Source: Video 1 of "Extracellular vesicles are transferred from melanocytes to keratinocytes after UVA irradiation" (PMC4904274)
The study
The authors expose primary human epidermal melanocytes and keratinocytes, grown alone or together, to UVA or UVB, and examine how the cells respond and whether the two cell types communicate.

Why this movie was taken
It is the live-imaging part of the co-culture experiments. Melanocytes were transfected with CellLight BacMAM GFP-LAMP-1 (green; LAMP-1 is a lysosomal membrane protein), then seeded with keratinocytes, which were not given this construct, at a ratio of 1:2 in 96-well plates and kept together for 24 h. The co-culture was then irradiated with UVA and filmed in an Incucyte ZOOM. It is a single panel combining phase contrast (grey) and green fluorescence. Individual cells are not labelled by type in the frames. One frame was taken every 10 min for about 2 h; the printed clock runs from day 0, 0:00 to 1:50 (h:min). Scale bar 200 µm. No unirradiated control is shown in this movie.

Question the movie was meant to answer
Where is the GFP-LAMP-1 signal in the co-culture during the first two hours after UVA, and does its distribution among the cells change or stay the same?

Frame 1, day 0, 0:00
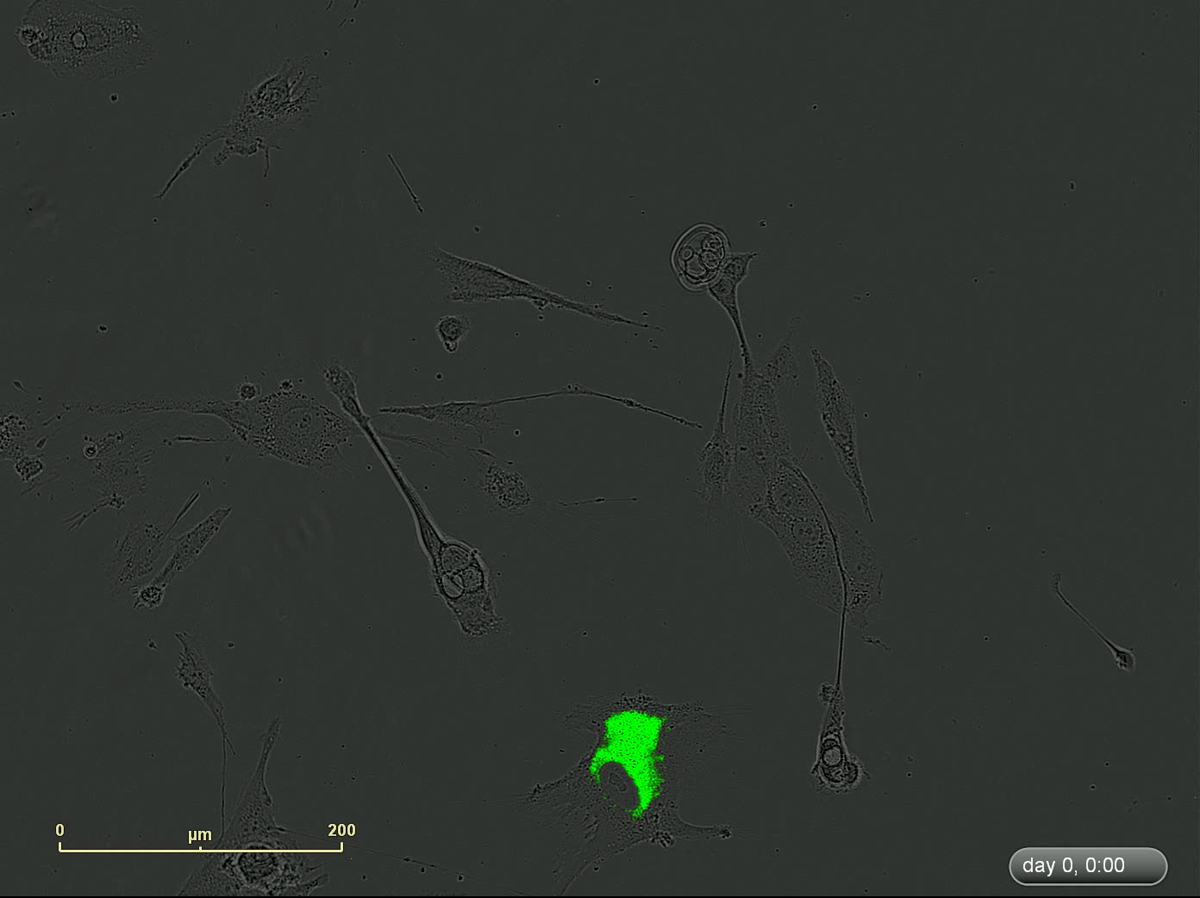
In skin, melanocytes make pigment in melanosomes, organelles related to lysosomes, and pass them to neighbouring keratinocytes, often through dendrites. LAMP-1 sits mainly in the membranes of lysosomes and late endosomes, so the GFP fusion tags that compartment in the melanocytes that took up the construct. UVA acts largely through reactive oxygen species, which can damage membranes, including those of lysosomes. The experiment asks whether tagged membrane stays in its cell of origin after UVA or appears in others.

At the start, detectable GFP-LAMP-1 is confined to one broad, spread cell, presumably a transfected melanocyte. Its lysosomal compartment is packed around and to one side of the nucleus, which stays dark with its nucleolus visible, while the thin outer cytoplasm and processes are almost free of signal. The signal is too saturated to resolve single lysosomes or to judge expression level.

The other cells, spindle-shaped, bipolar or flattened, show no detectable GFP, but the display blanks anything below a cutoff, so dim expression could be hidden. They could be keratinocytes or melanocytes that expressed little or none of the construct; shape alone does not settle it. The culture is sparse, and although a flattened and a bipolar cell lie edge to edge, the labelled cell has little obvious contact with neighbours, so direct transfer from it would have few routes. Several unlabelled cells already hold large vacuoles, probably a sign of stress, but without a pre-irradiation frame this cannot be attributed to UVA.

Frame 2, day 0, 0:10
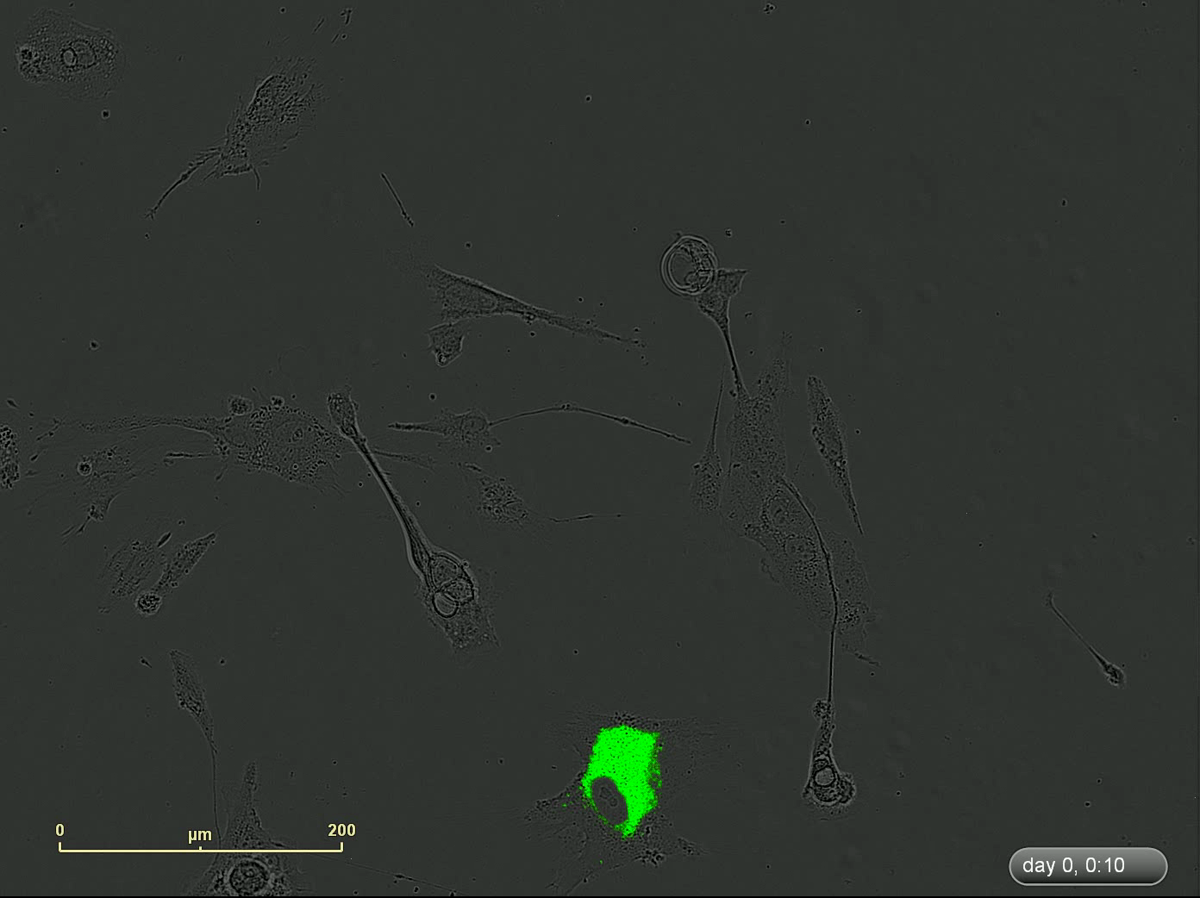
The labelled cell's lysosomal compartment now occupies more of the cytoplasm around the nucleus. GFP-LAMP-1 fills in on both flanks, closes most of the rim around the still-dark nucleus, and appears as separate puncta toward the side process and in the thin lower cytoplasm. Lysosomes travel along microtubules at up to about a micrometre per second, so ten minutes is ample for some to move outward. New synthesis could hardly add this much so quickly. Because the signal is saturated, a small change in focus or display could also lift dim lysosomes into view, so dispersal is only probable.

The same cell seems to have pulled in its short lower process, suggesting active cytoskeletal remodelling, although its nucleus barely moves once the shift shared by the whole field is discounted.

All the detected GFP remains inside this cell. Its neighbours, including the vacuolated ones, show none, so there is no sign of transfer yet.

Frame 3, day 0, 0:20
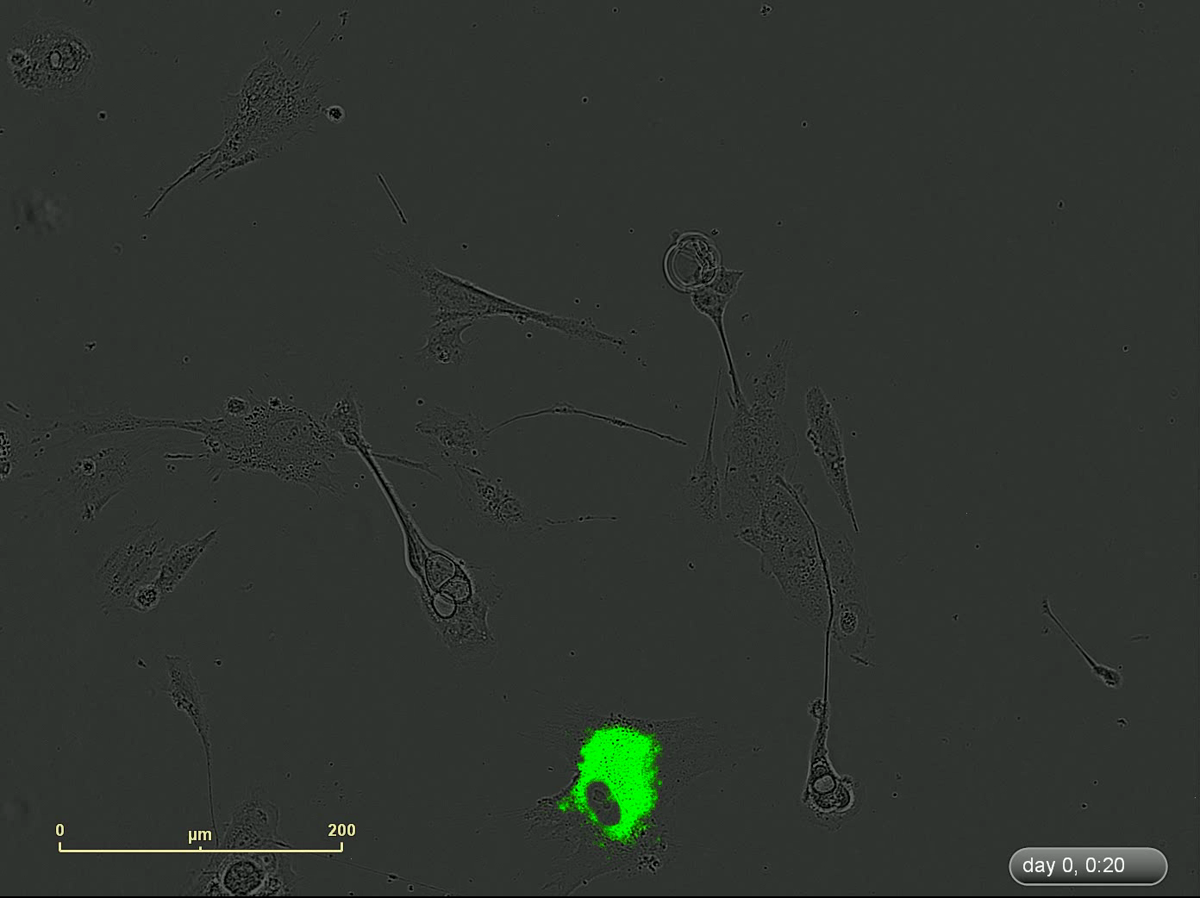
The labelled cell's lysosomal compartment occupies still more of the space around the nucleus, its detectable area rising from about 2,400 to 3,100 µm². GFP-LAMP-1 now forms a thick band on the flank that was only a thin rim, gathers as a cluster at the base of the side process, and breaks into puncta below the nucleus. It also overlaps one nuclear edge, probably lysosomes lying above or below it. Outward, microtubule-based transport would do this, and the new cluster in the side process supports some of it. A general brightening of the reporter or the channel would also push the visible edge outward on all sides in successive frames, and saturation prevents measuring amount, so the two cannot be separated. The thin outer cytoplasm stays mostly unlabelled.

Among the unlabelled cells, a small bipolar one has lost the process opposite its long, curved one, and its body looks broader. It probably retracted that arm, as motile cells often do; UVA need not be the cause. The large vacuoles in a neighbour persist with sharper outlines, which focus could explain.

No GFP is detectable outside the labelled cell, so this change is within one cell, not transfer.

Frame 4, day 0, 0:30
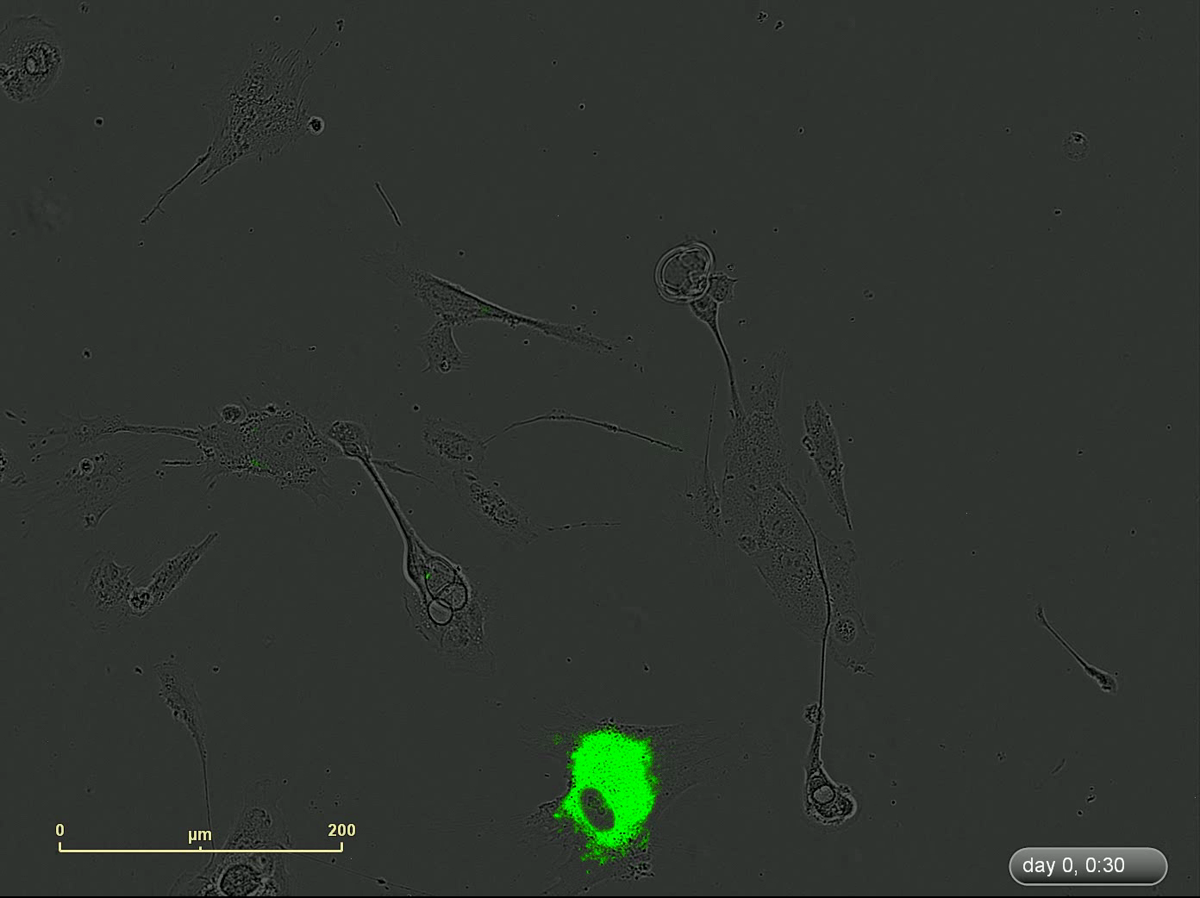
Weak GFP-LAMP-1-channel signal now appears outside the bright cell for the first time: a few specks in the broad flattened cell, one beside the vacuoles of the bipolar cell, and a fainter group in a spindle cell. A still fainter trace near the tip of a long, curved process has no puncta and may not belong to a cell. The labelled cells lie far from the bright cell, with no visible contact, so direct transfer from it is unlikely. Released vesicles could reach them through the medium, but the specks may equally be dim expression in other transfected melanocytes, autofluorescence, or signal just crossing the display cutoff. A small cell that touches the spindle cell's flank has no signal to give it. Whether the specks persist will help decide.

In the bright cell, the detectable lysosomal area keeps growing: more puncta lie below the nucleus, and a separate cluster sits in the thin upper cytoplasm, consistent with some outward movement. The signal over the nuclear edge has cleared, as expected if those lysosomes moved off.

Elsewhere, an unlabelled flattened cell draws in much of its broad sheet beside an elongated neighbour, an active retraction that needs no exchange of GFP.

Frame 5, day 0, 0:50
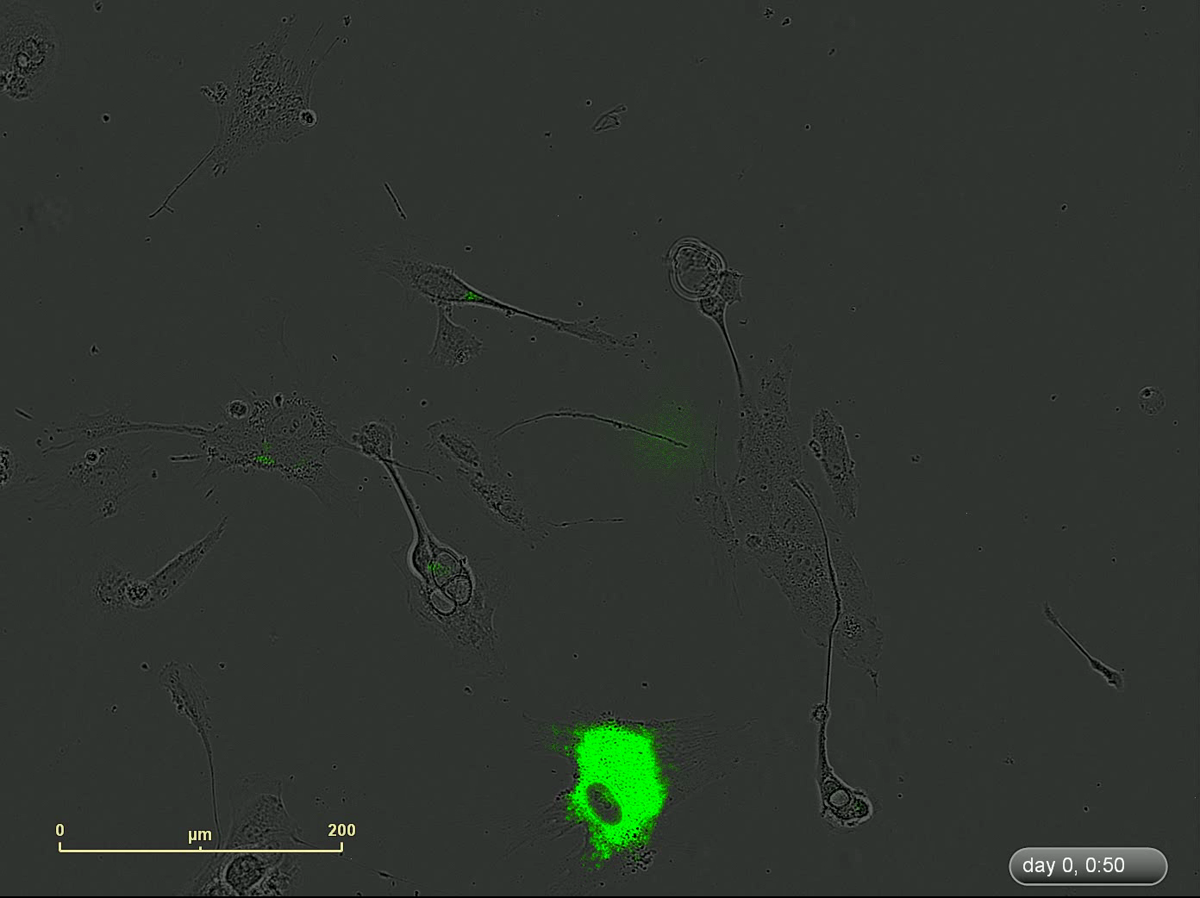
Weak GFP-channel signal persists and strengthens in the same cells that first showed it, so it is not a one-frame fluctuation. The spindle cell now has a compact cluster where its body narrows into the long process, the bipolar cell has a patch of puncta beside and over the edge of its vacuoles, and the flattened cell has more puncta along one side. A fourth cell, small and vacuolated with a long process, shows its first faint puncta beside its large vacuole. Such local clusters fit lysosomes or late endosomes. A near-simultaneous rise in separated cells, with no visible bridge to the bright cell, argues against direct transfer from it. Dim reporter expression of their own, autofluorescence or improved detection seem likelier, but uptake of released vesicles remains possible.

The trace near the curved process's tip is now a diffuse haze about 70 µm across, mostly over cell-free ground near the centre of the field. It is not labelled lysosomes in the process, and probably reflects rising background, or material out of focus, crossing the display cutoff. Rising background would also help reveal dim cells.

In the bright cell, more lysosomes are visible in the thin upper cytoplasm, while the granular side process appears shorter. Most signal still surrounds the nucleus.

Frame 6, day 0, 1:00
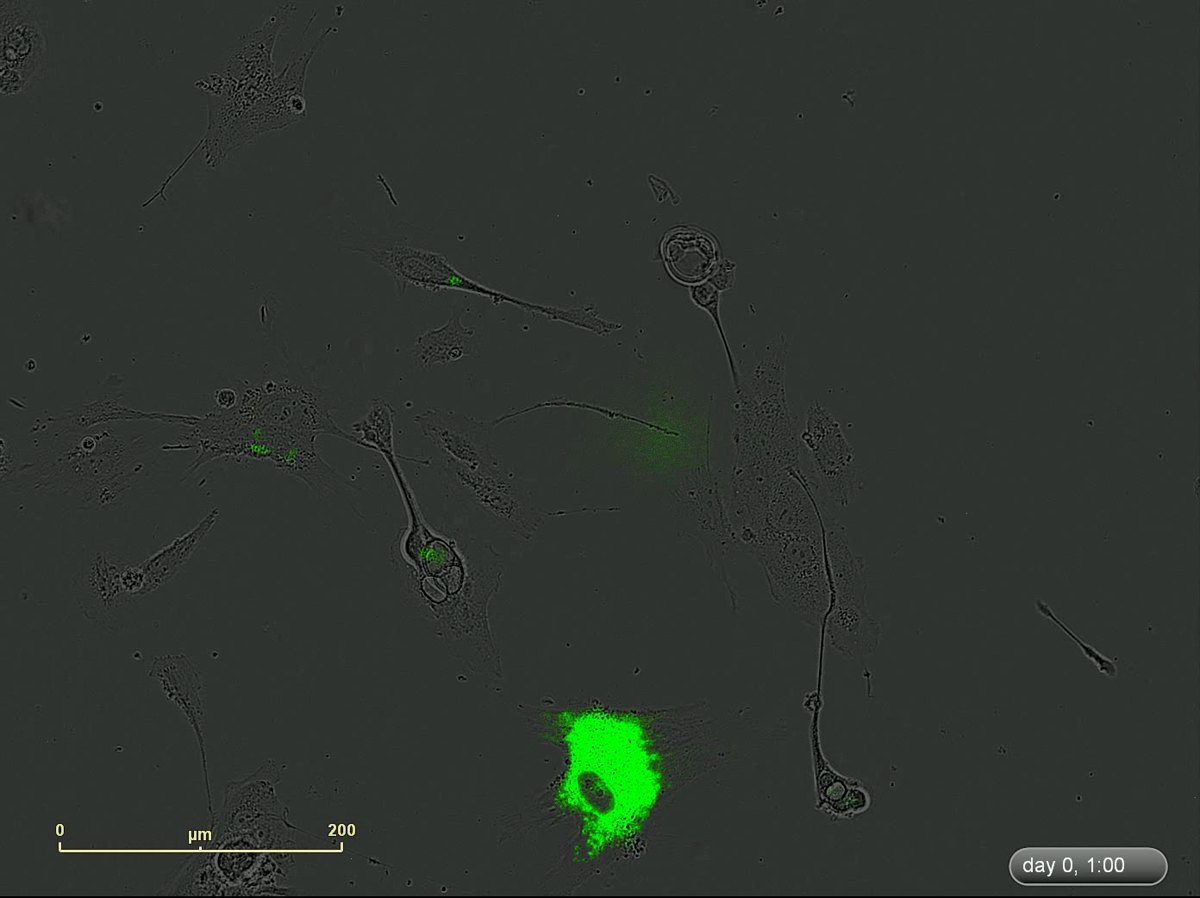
The weakly labelled cells keep strengthening and rearranging their signal internally. In the broad flattened cell, what was mainly one patch is now two or three separate clusters of puncta, and in the bipolar cell the patch has spread over the largest vacuole. That overlap could mean endolysosomal membrane on or around the vacuole, but this view cannot separate it from puncta lying above. The spindle cell's cluster stays at the base of its process, and the small vacuolated cell with the long process brightens beside and over its vacuole. Since these are the same cells as before, dim expression of their own remains a likelier explanation than arrival from the bright cell, though autofluorescence is not excluded.

The flattened and bipolar cells, which lay edge to edge earlier, have drawn apart and left a thin process of the flattened cell touching or crossing the bipolar cell's upper end. This old contact is a possible route between them, but no puncta lie along it. The bipolar cell's sheet narrows and extends to a point, suggesting active protrusion.

The bright cell shows more lysosomes in its upper corner and faint ones along the opposite flank. Outward movement is possible, but because dim signal is emerging in separate cells too, better detection of lysosomes already there is also possible.

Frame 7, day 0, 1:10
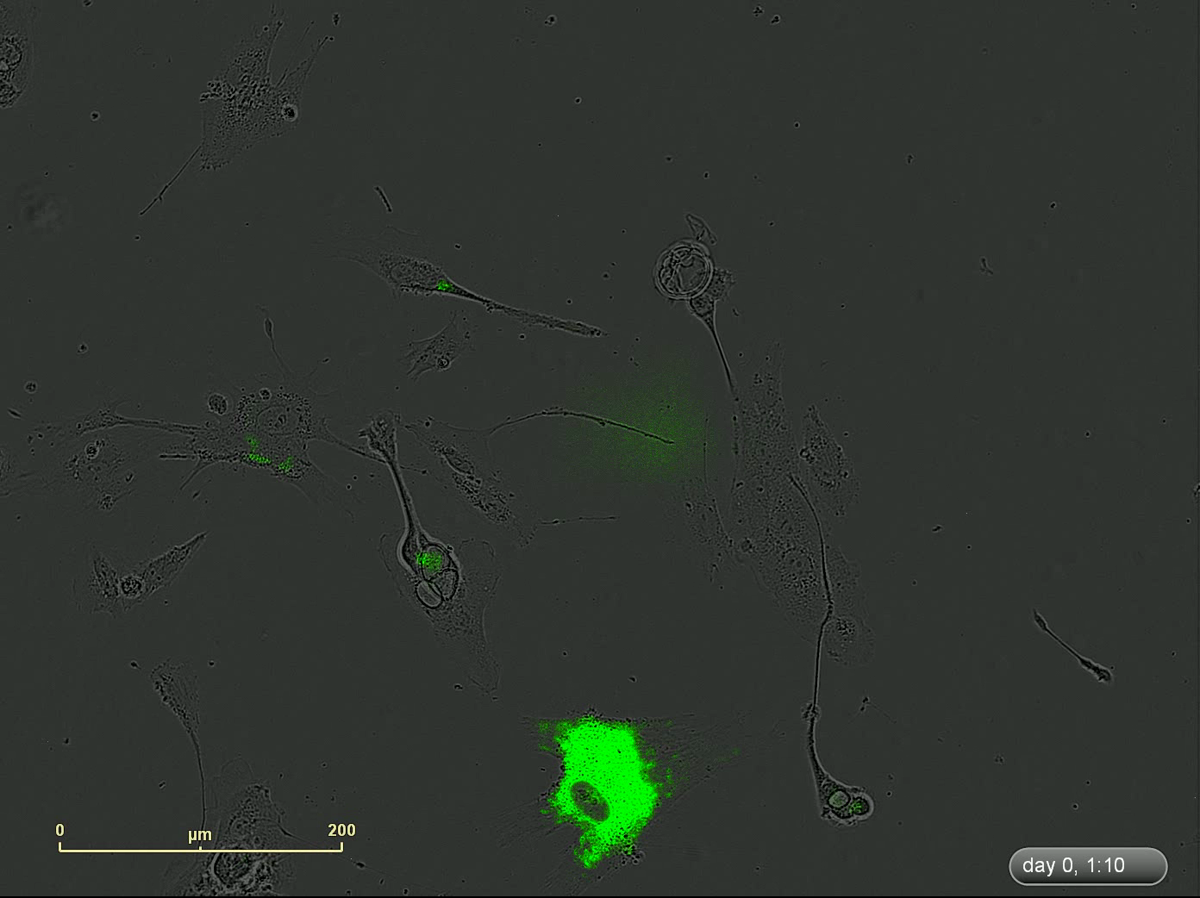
The bright cell's lysosomes are now visible farther into its thin cytoplasm, most clearly on the flank away from the nucleus, where faint GFP-LAMP-1 traces have become distinct clusters beyond the main mass. Puncta also sit further out in the upper corner, and those below the nucleus have gathered into a rounded group. Outward transport along microtubules would fit the clusters that change shape, but growth on several sides at once also fits rising brightness, and saturation hides any loss from the dense perinuclear pool.

The flattened cell's clusters stay on one side of its nucleus, and the bipolar cell's patch remains over its upper vacuole. The small vacuolated cell beyond the bright cell's extension gets brighter beside and over its vacuole, and a vacuolated cell at the field's edge shows its first faint specks. No puncta lie along the thin process where the flattened and bipolar cells meet or cross, so transfer there is unsupported.

The bipolar cell's thin sheet bulges outward beside the vacuoles, probably by lamellar protrusion, so it still remodels its edge despite heavy vacuolation.

The haze around the curved process widens but does not follow the cells as they shift together across the field. It is therefore probably background in the light path rather than material lying among the cells, and its rise warns that dim signal is becoming easier to see everywhere.

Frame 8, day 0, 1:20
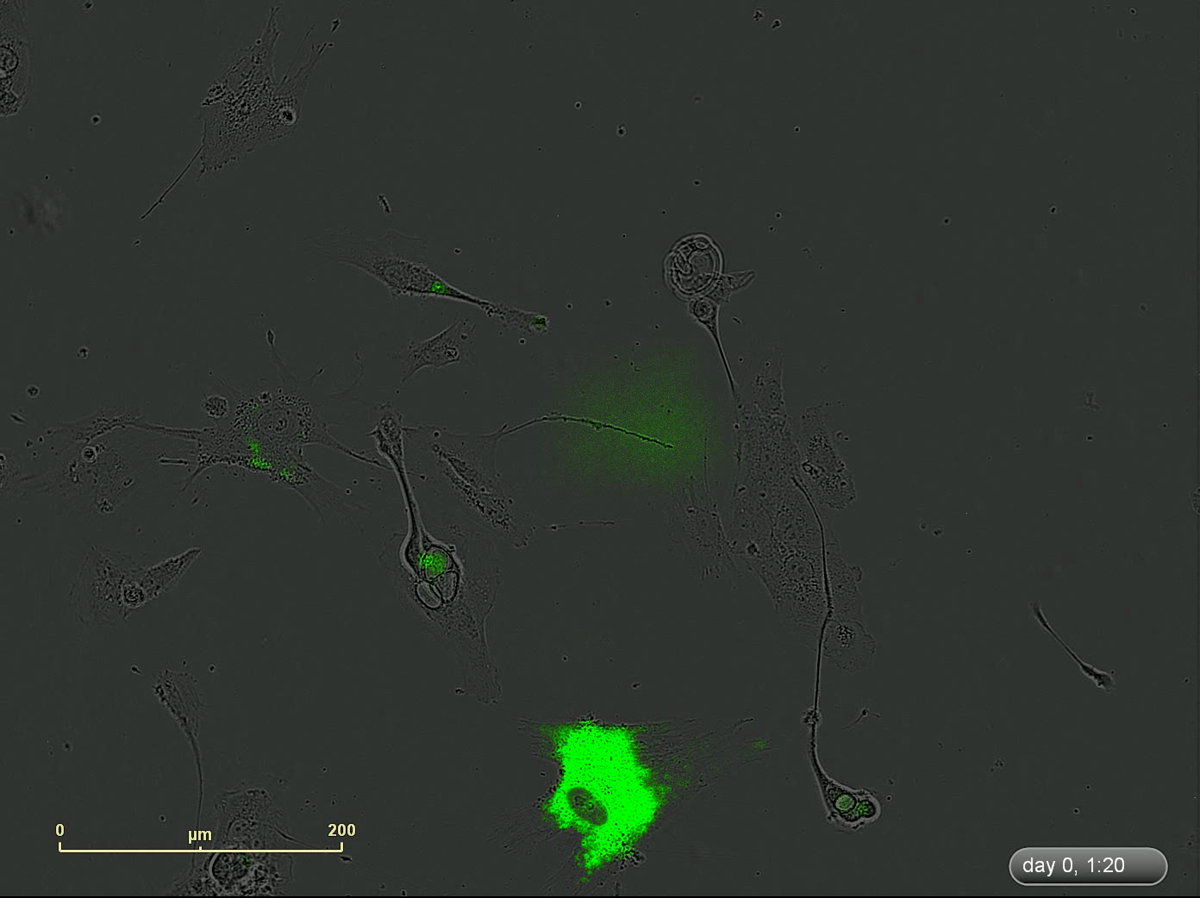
The spindle cell has pulled its long process back by roughly 40 µm in ten minutes, leaving a blunt end that now carries a GFP-channel cluster, while the cluster at the process base remains. The body has been edging away from this end, so the process is probably a trailing tail released from the substrate. Actomyosin-driven retraction probably gathered thinly spread labelled organelles into the shortened tip, making them detectable. No cell touches that end, so neither donation nor receipt is supported.

The bright cell shows more lysosomes along its thin side extension: the faint outermost puncta give way to a brighter group almost 20 µm further out. Motor-driven transport easily covers that distance, though these need not be the same lysosomes. They remain inside the cell, short of any neighbour.

In the bipolar cell, the patch over the upper vacuole is rounder and fuller, fitting endolysosomal membrane on or around it. The small vacuolated cell with the long process also brightens, even as its body moves away from the bright cell's extension. Dim expression or autofluorescence remains likelier than transfer.

